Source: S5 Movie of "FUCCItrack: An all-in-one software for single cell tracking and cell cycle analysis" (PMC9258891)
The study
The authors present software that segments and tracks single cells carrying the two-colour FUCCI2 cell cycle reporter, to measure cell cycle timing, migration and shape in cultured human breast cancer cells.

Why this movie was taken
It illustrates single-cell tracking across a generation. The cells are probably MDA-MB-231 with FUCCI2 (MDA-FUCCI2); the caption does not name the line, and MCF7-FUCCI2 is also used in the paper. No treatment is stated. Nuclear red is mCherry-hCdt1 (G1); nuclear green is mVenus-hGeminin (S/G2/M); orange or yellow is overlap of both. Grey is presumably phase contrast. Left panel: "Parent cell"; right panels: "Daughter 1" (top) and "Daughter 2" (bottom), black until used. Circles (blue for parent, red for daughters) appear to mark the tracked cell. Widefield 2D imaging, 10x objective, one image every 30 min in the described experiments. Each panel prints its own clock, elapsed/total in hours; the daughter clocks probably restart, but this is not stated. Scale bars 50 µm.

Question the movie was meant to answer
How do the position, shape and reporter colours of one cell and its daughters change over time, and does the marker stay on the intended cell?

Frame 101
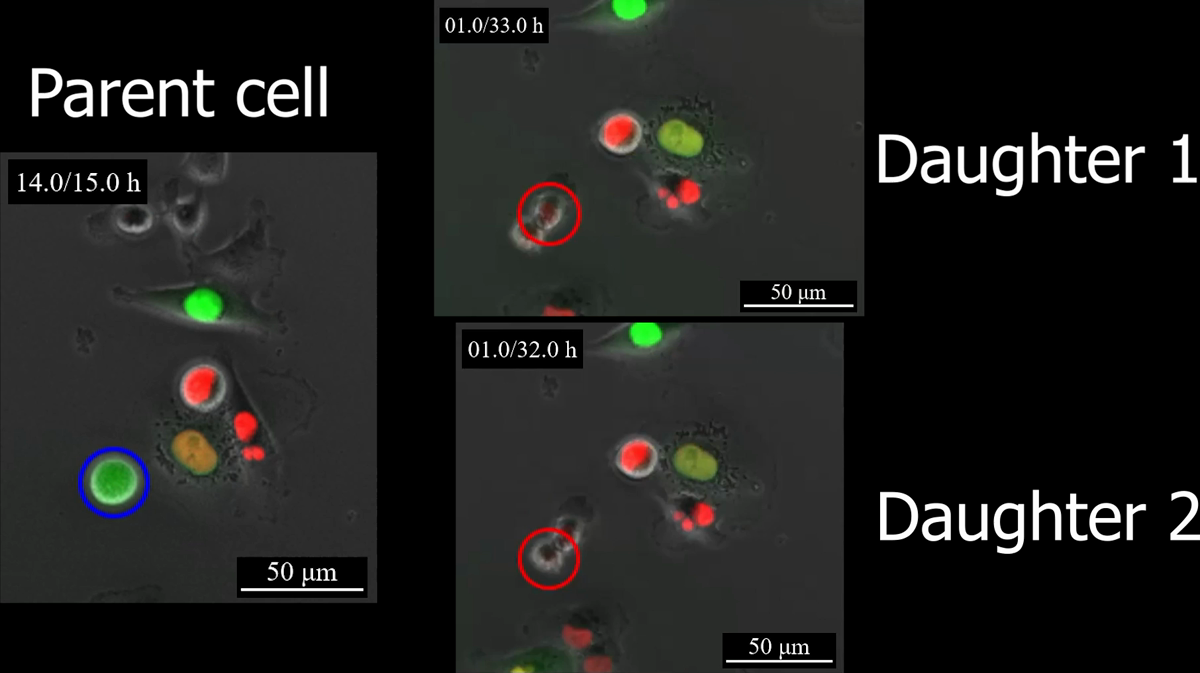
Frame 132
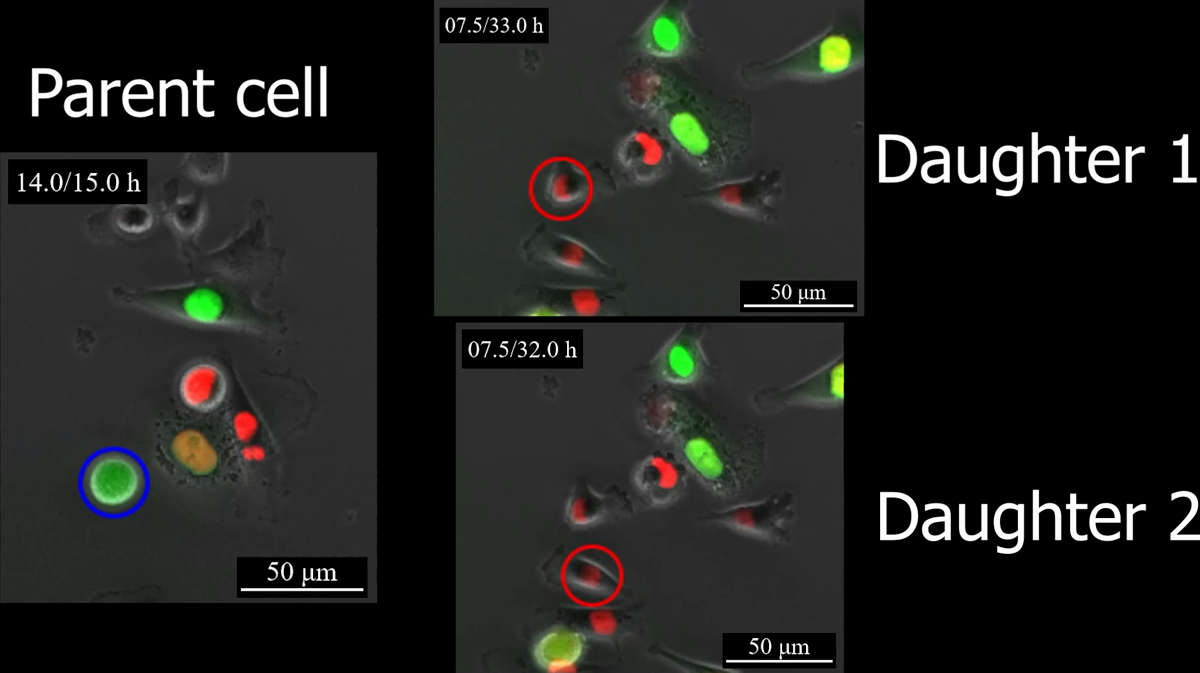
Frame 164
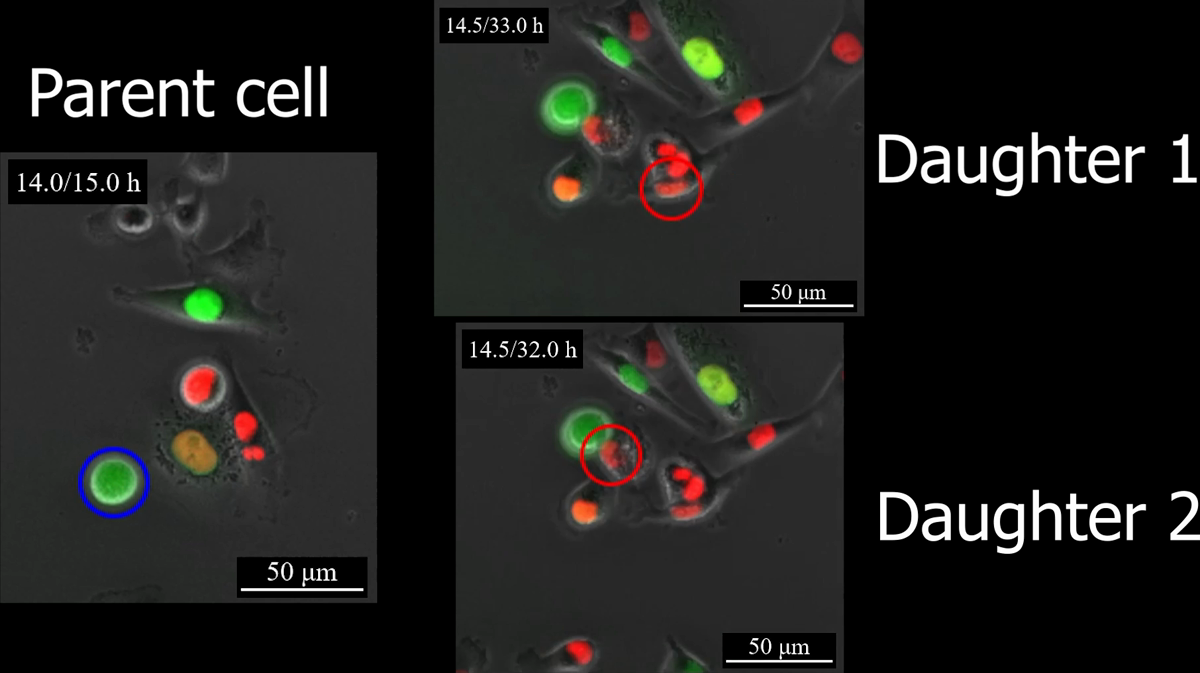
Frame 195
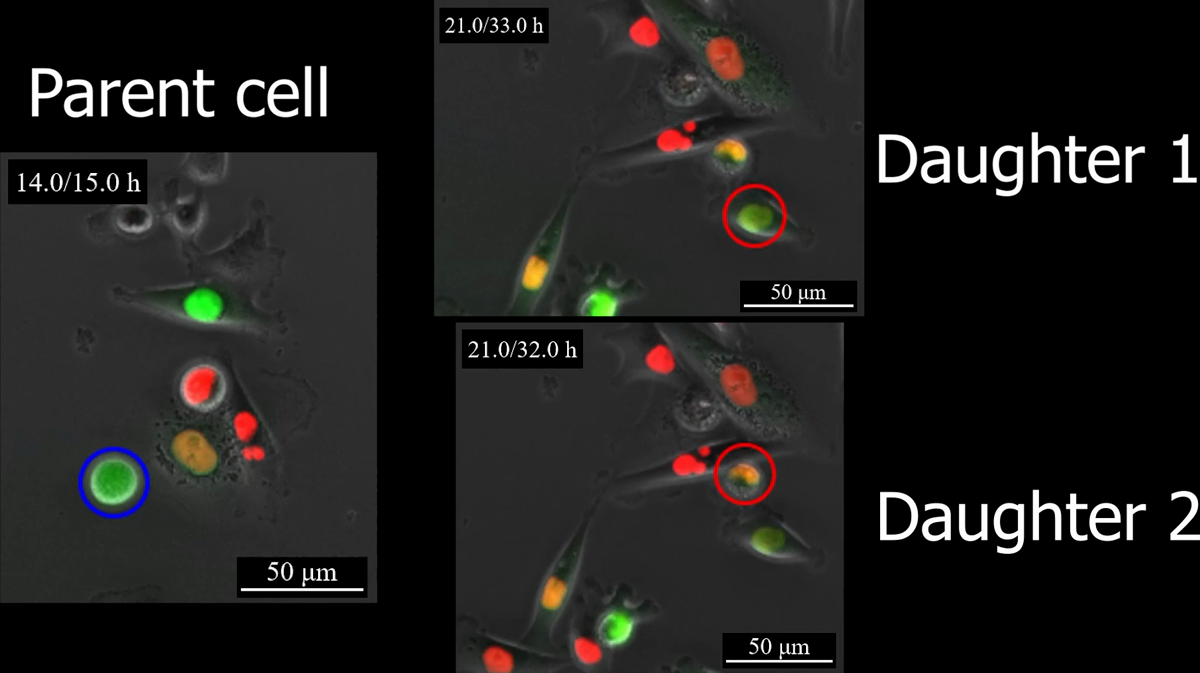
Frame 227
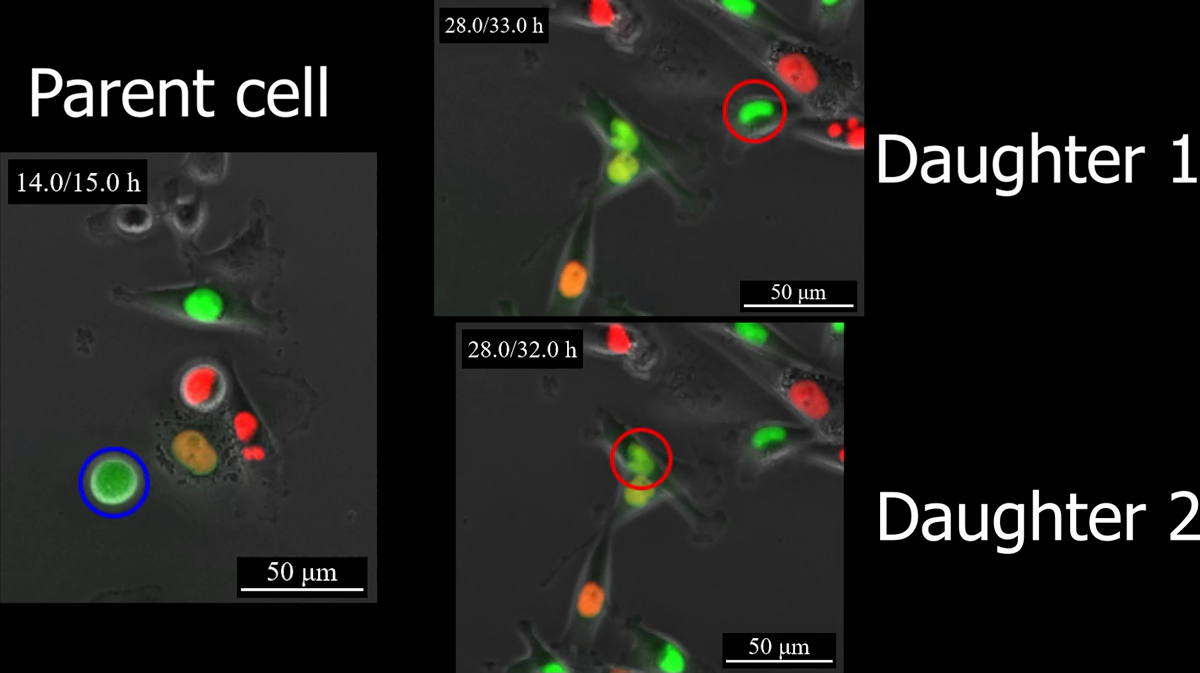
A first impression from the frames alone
A cell stays a mitotic-like sphere for about 8.5 h, then abruptly loses hGeminin without recognisable G1 daughters. Seen: an hGeminin cell rounds into a smooth sphere with signal throughout at 8 h and a sphere of the same look persists to about 16.5 h; by 17 h it is pale and ring-like, and unlabelled phase-bright bodies remain. The parent passes the same stage in roughly one to two hours. This cell is probably the hGeminin-positive migrant present since about 3.5 h on the parent clock, so it may also have had a long S/G2 before failing. Inference: prolonged checkpoint arrest followed by slippage and death, or death in mitosis with leakage of the reporter. The sudden loss cannot separate APC/C-driven proteolysis from membrane rupture.

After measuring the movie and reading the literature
One cell stalls while round, then collapses
One untracked breast cancer cell rounded up as if to divide but stayed round for more than eight hours, then lost its S/G2/M reporter within half an hour and shrank into fragments, while other cells seen rounding in the same movie split within about two hours.

The tests that would settle this, DNA, membrane and caspase markers at short intervals, cannot be run on this file. What follows is one cell.

Cells in this movie normally round up, fill with hGeminin reporter and split. In 5 of 6 followed rounding events the sphere lasts 1-3 half-hourly images. In the sixth it lasts 18, from 8.0 to 16.5 h. When it crosses the large cell's nucleus at 12.5-13.5 h, separated phase and fluorescence show one sphere at each time point. The duration stands.

'Abruptly' needs amending. Between unoccluded images at 8 and 15.5 h integrated green falls 39%. The curve is uneven, with reversals when neighbours overlap or focus shifts, and the half-life depends on which frames are fitted (7 to 13 h). Other green nuclei brighten for part of this time, but one later dims, and they make new reporter, so bleaching is not excluded. The remaining green then goes within 30 min. The smooth sphere becomes a pale ring with a smaller body, then two small bright rings, then debris.

I infer mitotic arrest and death without viable daughters. Evidence against certainty: two bodies are present at 17-18 h, normal divisions lose green just as fast, and lack of red is weak because both divisions measured at high gain had red already while round, and two neighbour pairs look pale for up to 2 h. Remnants are identifiable for only about 2 h and merge with older debris. A late division whose daughters both died is therefore the main rival at 22%. The stronger evidence is shrinkage and no respreading.

Cause and mechanism are untested. Slow cyclin B1 degradation is described in drug-arrested cells, and strong light can prolong mitosis (abstract); LEDs here ran at full power. The long S/G2 suggestion is also untested: the cell was green for at least about 15.5 h before rounding, which is only a minimum.

The source text found by keyword, Figs 1-4, S1 Fig and S1 File do not report the event; Fig 5 and S2-S4 Figs were not opened. No equivalent was seen in sampled frames of four other movies. The nearest opened paper, PMC3344859, shows FUCCI cells dying at identified stages after perturbation. What remains is one more example of a known fate. It has a practical point, inferred and not tested: software that pauses on a drop in mVenus could flag this collapse as a division.

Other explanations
1. Late division at about 17 h with both daughters dying: 22%. For: two bodies at 17.0 h and two rings at 18.0 h, drop in green like a normal division. Against: bodies small and unequal, shrinking, no respreading.
2. Dying G2 cell that rounded but never entered mitosis: 7%. For: carried passively by neighbours. Against: smooth outline, whole-cell reporter, same look as cells that then divide.
3. Slippage into one tetraploid cell that then died: 5%. Against: no respreading and no red nucleus.
4. Two spheres mistaken for one: 1%. Against: one sphere at each time point.
Long S/G2 before rounding: not tested. Linking panels by inference, the cell is green from at least 6.5 h on the parent clock, a minimum of about 15.5 h before rounding. A minimum neither supports nor excludes a long S/G2; the paper's S/G2/M range is roughly 14-30 h.

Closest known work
Nearest opened: PMC3344859 (passages): FUCCI time-lapse of single cells dying in red or green after Cdc7 depletion, with death after aberrant M phase in p53-negative cells. Same readout and type of fate; differs in being induced and in HeLa/U2OS. PMC3006339 (passages): drug-arrested cells either die or slip as cyclin B1 is slowly degraded; differs in drug and reporter. PMC8068389 (passages): chromosomal instability in MDA-MB-231; no matching timing found. Abstract only: PMC10620154 (light prolongs mitosis), PMC10764939 (mitotic apoptosis). Left as new: only one further example, in a culture with no stated treatment.

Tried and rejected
Rejected: two-cell mix-up and splice; healthy red daughters leaving the cluster (the red nuclei around it were present before).
Not rejected: bleaching. The control cells are interphase cells that make new reporter. The large nucleus rose 156 to 184 (8-11.5 h) but fell to 116 by 15.5 h as its red rose; a small green nucleus rose 65 to 104 (14-17 h), with a dip on the way. They argue against a field-wide dimming, not against bleaching in a rounded cell with low synthesis.
Dropped: the granular ball as a product of this cell alone. A red cell broke down there at about 2-5 h and its debris travels with the cluster.
Dropped from my first draft: the claim that a long S/G2 is excluded, and the claim that lack of red is decisive.

